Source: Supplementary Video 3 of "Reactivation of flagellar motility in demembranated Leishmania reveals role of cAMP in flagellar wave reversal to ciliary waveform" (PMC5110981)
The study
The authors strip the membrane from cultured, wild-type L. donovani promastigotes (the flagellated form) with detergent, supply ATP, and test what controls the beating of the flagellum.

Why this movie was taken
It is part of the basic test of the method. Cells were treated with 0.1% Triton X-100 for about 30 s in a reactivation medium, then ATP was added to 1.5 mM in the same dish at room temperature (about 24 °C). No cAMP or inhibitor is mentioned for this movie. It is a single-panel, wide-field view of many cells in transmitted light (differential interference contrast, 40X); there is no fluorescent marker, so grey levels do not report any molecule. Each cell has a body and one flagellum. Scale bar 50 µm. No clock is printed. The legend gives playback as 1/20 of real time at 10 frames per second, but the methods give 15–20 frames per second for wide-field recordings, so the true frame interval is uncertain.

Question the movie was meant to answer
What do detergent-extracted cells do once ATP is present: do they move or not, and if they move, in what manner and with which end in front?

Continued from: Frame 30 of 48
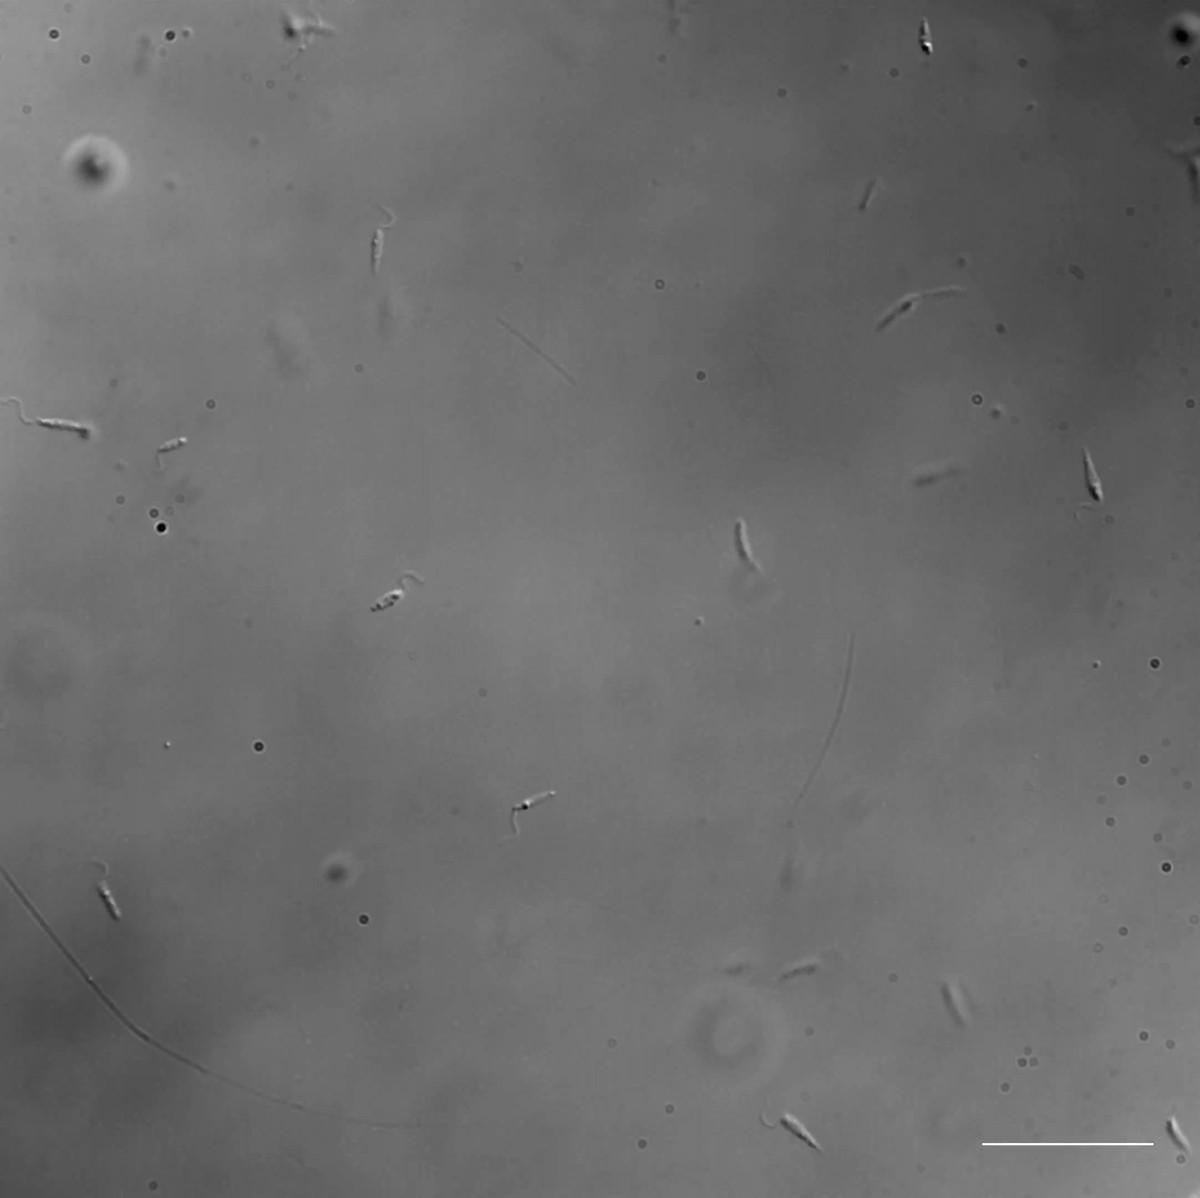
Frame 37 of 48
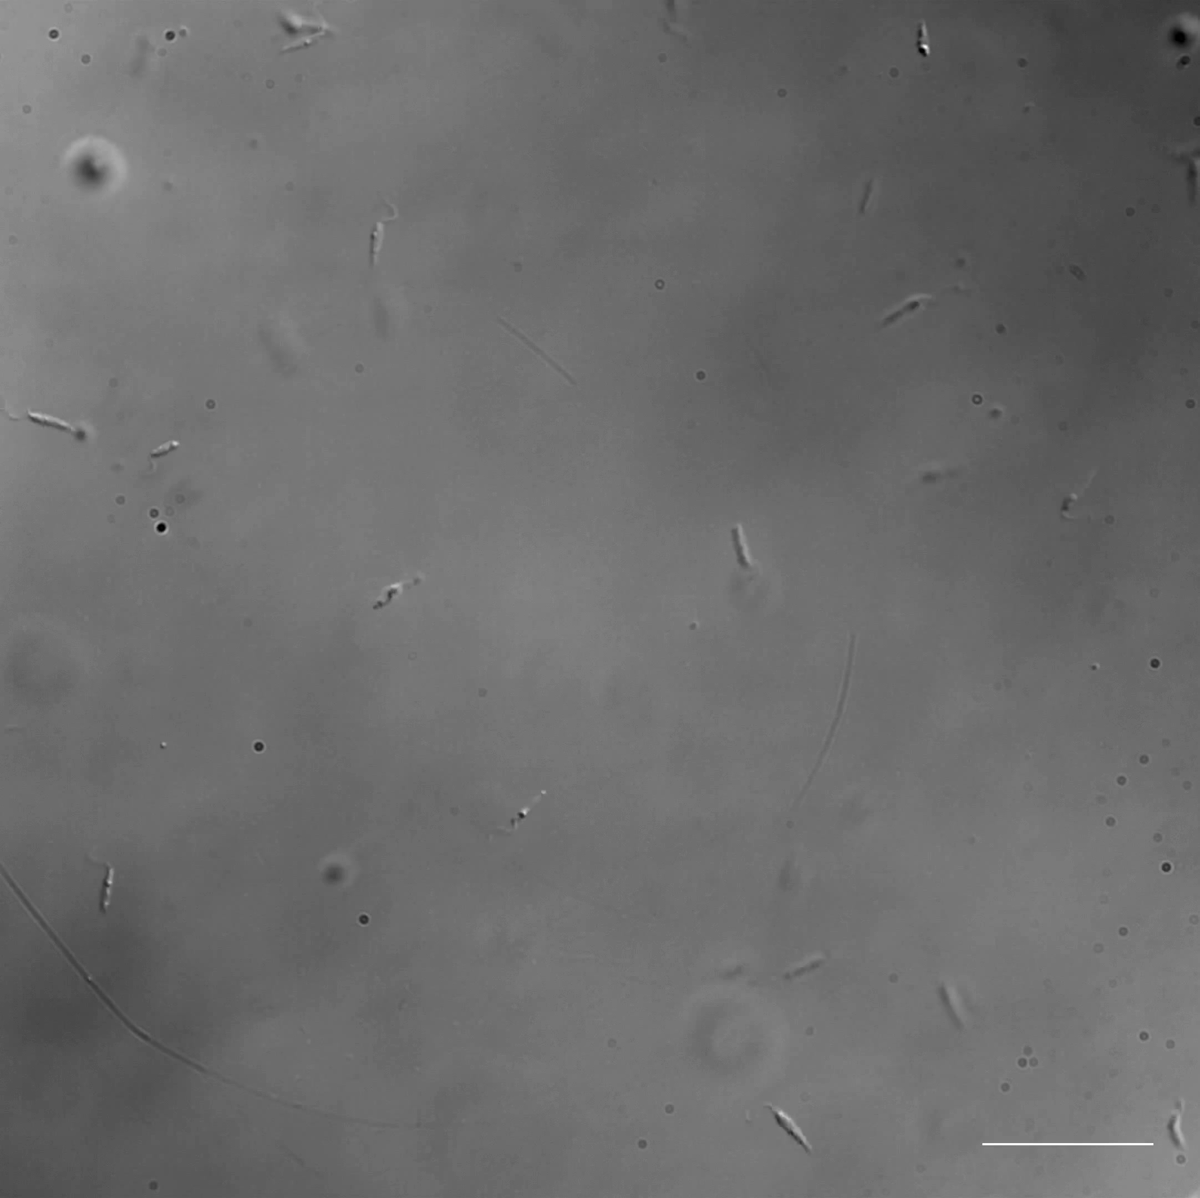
The beat swings some models in larger arcs, still with flagellum-first gain. The far-right cell whips from a lean on one side through upright by roughly 45°, while its flagellum goes from a hook under the body's front to an S. Opposite bends on one axoneme mean dynein-driven sliding is regulated differently along its length, as a travelling wave requires, but travel direction stays unreadable. This third swing supports rocking, though its size suggests some reorientation too. The cell then fades as its flagellum blurs, and the upper-right flagellum dims likewise, probably tilting out of focus in a three-dimensional beat or roll.

The lower-left body turns about 35°, passing upright, with its flagellum still bent to the same side. The below-centre body steepens by about 25°, and the lumpy cell's hook opens. Loose particles drift by about 1 µm or less. The far-right cell gains perhaps 4 µm beyond that drift, the lower-left and upper-left cells about 3 µm, each toward its flagellum. The central body gains only about half a micrometre beyond the drift, although a blurred flagellum loops ahead of it; it is a slow model in this interval, not a passive particle. Thrust therefore differs between cells, and their separate headings still point to the axonemes as its source.

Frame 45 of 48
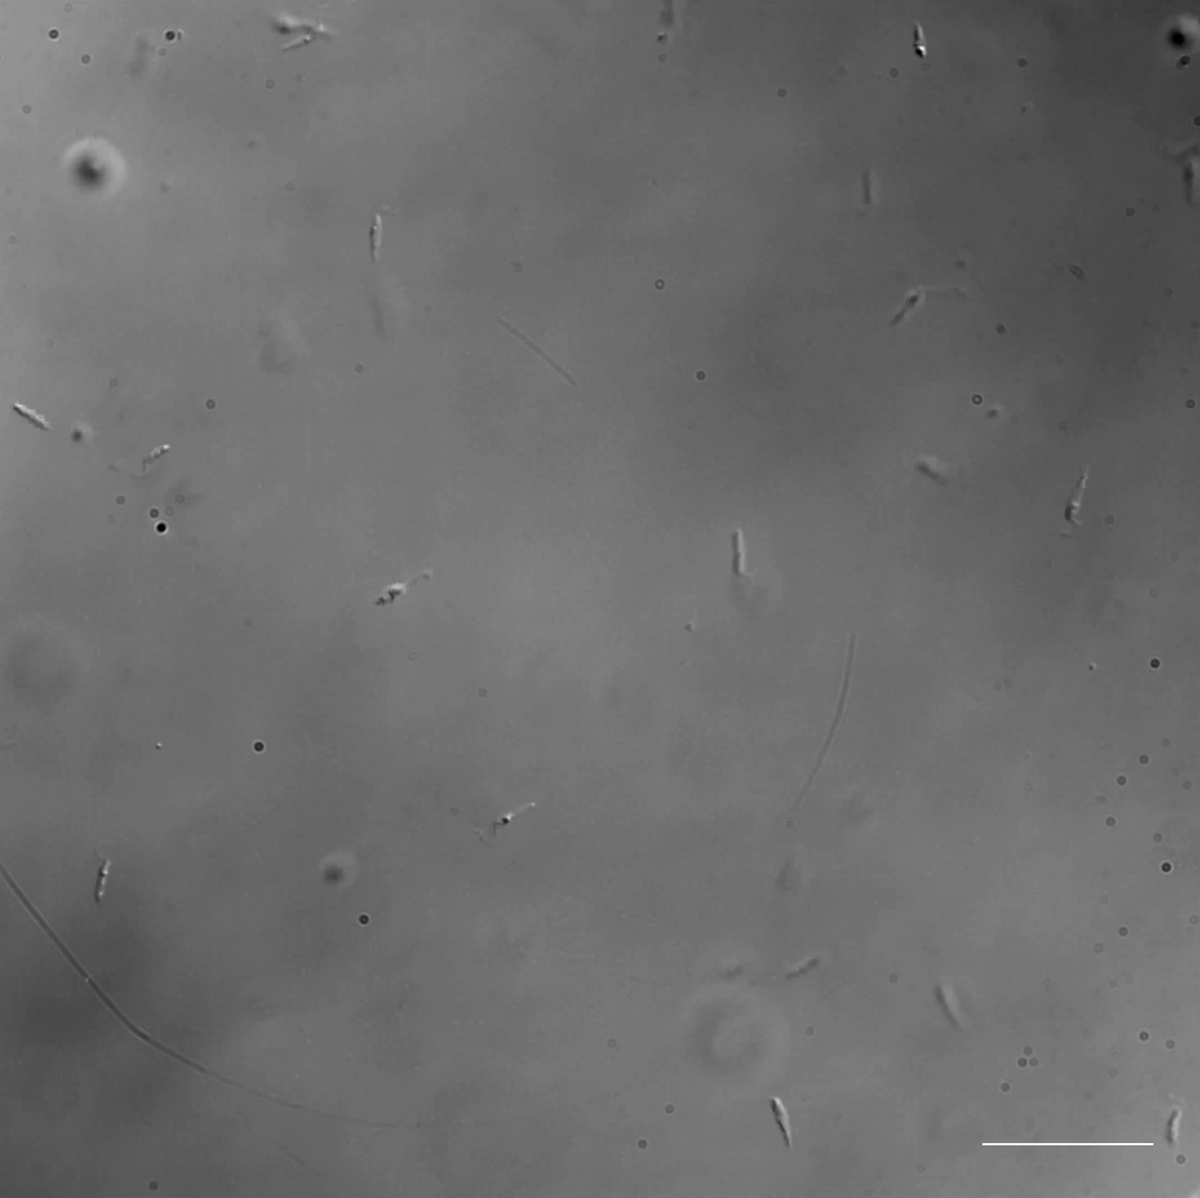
The axonemes keep cycling between bends, so the reactivated models go on rocking as they advance. The far-right body swings to upright and then partly back, while its flagellum sweeps to one side and returns beneath the front. The front's excursion largely cancels, leaving only about a micrometre of gain. The cell near the scale bar first flattens, then steepens by about 45°. The upper-right body turns against its sharply bent flagellum, now visible again, which supports tilting out of focus earlier.

Flagellum-first gain continues: the left cell moves 6–7 µm, leaving a nearly stationary particle behind, while loose particles drift less than 1 µm. The upper- and lower-left cells gain roughly 2–3 µm. The below-centre cell moves about 4 µm toward the end that carries its bent, faint flagellum, keeping its earlier heading. The cell near the scale bar also moves about 4 µm toward its own flagellum, so its rocking accompanies swimming. The central body turns about 15° as its flagellum, mostly out of focus, changes shape at the leading end, and it gains between one and two micrometres beyond the drift. Wave direction remains unreadable.

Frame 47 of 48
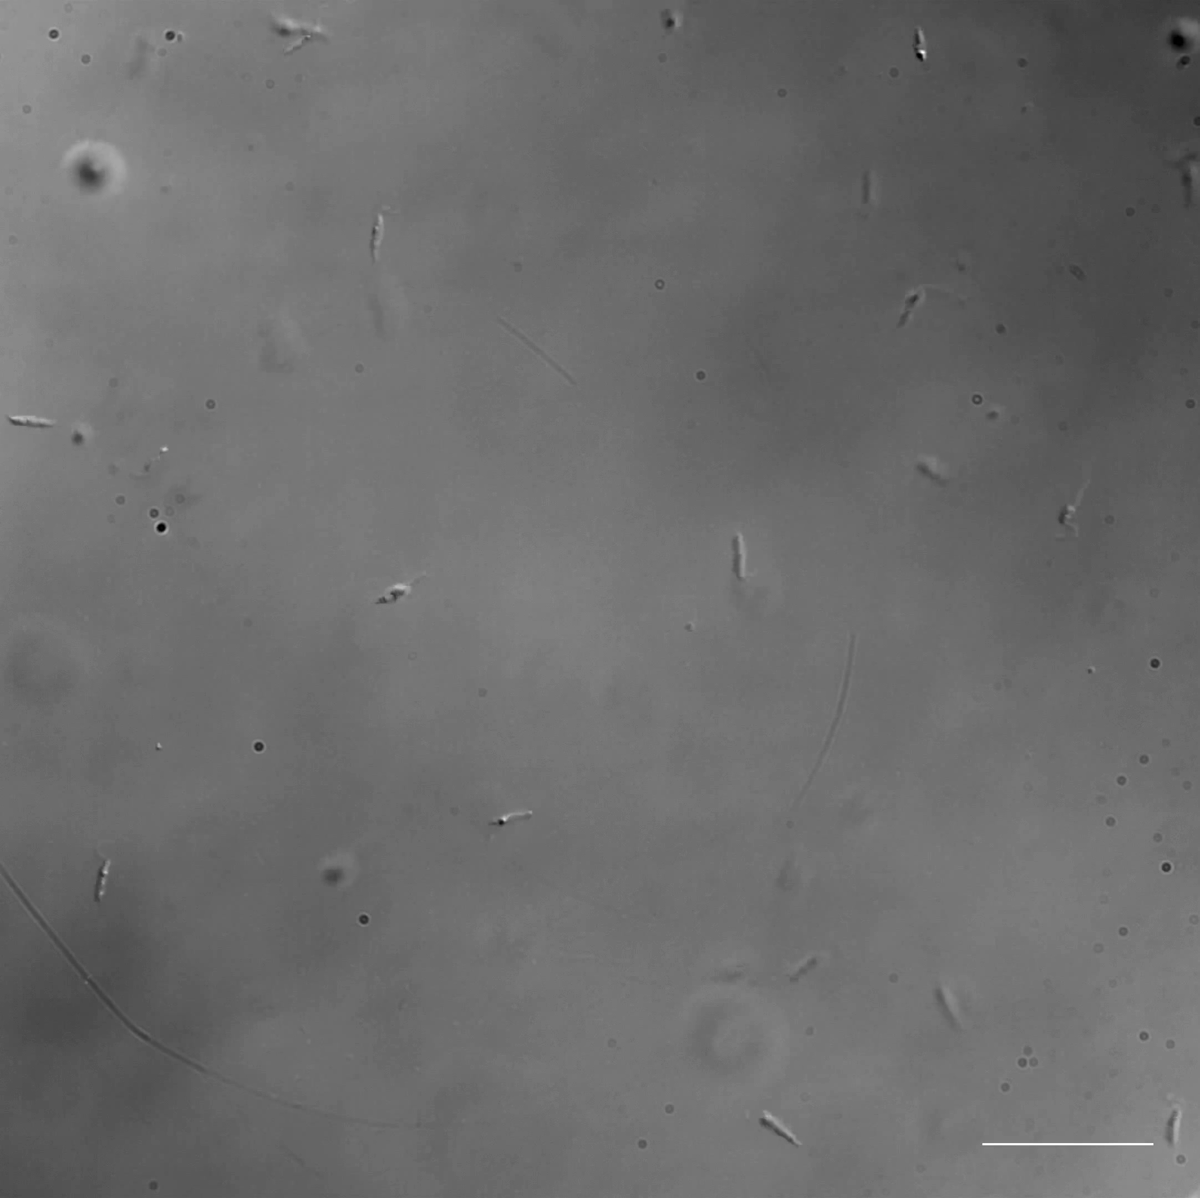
The axonemes still bend their models between opposing positions, so over this short interval the cells mostly turn rather than travel. The cell near the scale bar flattens by about 30–35°, undoing much of its last steepening, and the cell below the centre flattens by some 15–20°. The upper-right body steepens instead. Particles around them hardly move, so this mixed turning must come from each cell's own beat.

The lumpy cell's flagellum loses the small hook at its tip and straightens, with about a micrometre of shift toward it. The upper-left cell barely advances, and only part of its flagellum is in focus. The left-edge body swings nearly level, but its flagellum now probably lies outside the field.

Its inner neighbour, which carries a bent flagellum, loses almost all body contrast, leaving a bright rear end and faint traces of body and flagellum in place. The same cell looked faint at the start and again around frame 23, and each time its body outline returned, so it is probably rolling or tilting as it swims rather than breaking up. The flagellum-first reading stands; wave direction is still unresolved.

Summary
The Leishmania models keep the machinery for swimming. Axonemal dynein, supplied with ATP, bends the flagellum, and the flagellum drags and counter-rotates the detergent-extracted body. In frames 1–15 the axonemes change shape and the bodies rock, although drift hides some of the progress. By frame 23 several cells advance on different headings, each behind its own flagellum. In frames 30–47 they alternate swings with short gains.

From frame 1 to 47 the left cell moves about 20 µm, the below-centre cell 18–20 µm, the far-right cell about 16 µm, the lower-left and near-scale-bar cells about 15 µm and the upper-left cell about 10 µm. Loose particles typically drift about 4 µm, and the upper-left cell moves against that drift.

The 48 frames hold only 18 different images; the rest are repeats. If each image is one camera exposure at 15–20 frames per second, the record lasts about 0.9–1.1 s and the fastest cell swims at roughly 18–24 µm/s before drift correction. That suits cultured L. mexicana promastigotes, which average 18 µm/s (PMC8238501). The legend's rate implies 0.24 s and over 80 µm/s, which is implausible. A companion 200 frames-per-second movie of a reactivated model shows about 19 beats per second, so here each image may fall nearly a whole beat after the last, and the slow rocking may be stroboscopic.

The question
With ATP present, many extracted cells move, and those with a visible flagellum mainly swim flagellum-first. They rock and turn as they go. Frames 15 and 23 show flagella ahead of the left, far-right, upper-left and below-centre bodies. Comparing frames 1, 23, 37 and 47 shows their separate headings, which exceed or oppose the drift.

The movie answers clearly that they move and which end leads. It answers the manner only partly: wave direction and beat rate are unresolved. The companion high-speed movie does show bends travelling from tip to base in one reactivated model, which supports the same reading here. This movie has no control of its own, but in the paper's other movies extracted cells without ATP only drift together with nearly fixed shapes, and cells begin to swim after ATP is added. Complete extraction of every cell is still not shown.

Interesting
1. The lower-left body turns about 110° in one overall direction, from level (frame 1) through diagonal (23) to past upright (47), while others rock back. Its flagellum stays bent toward the same side of the body. Its axoneme may keep a static curvature or beat asymmetrically. I am confident of the turn, not the cause. High-speed tracing of flagellar curvature would separate these from rolling or wall effects.

2. The upper-right cell changes flagellar shape and body angle (frames 15–47) yet ends within about 2 µm of its starting place. Its strokes may be reciprocal, or base-to-tip beats may cancel tip-to-base ones. Confidence is moderate, since weak adhesion could also hold it. High-speed imaging with flow-tracking beads would test this.

3. The models differ in thrust. Relative to the drifting fluid, the left cell gains about 20 µm, but the lumpy cell about 10 µm and the central cell, whose flagellum is out of focus, about 7 µm. Uneven extraction might damage some axonemes or remove regulators, but the cells' depths differ and so may their local flow, so this is speculative. Membrane-impermeant dye, axoneme staining and ATP titration, matched to each cell's speed, would test it.

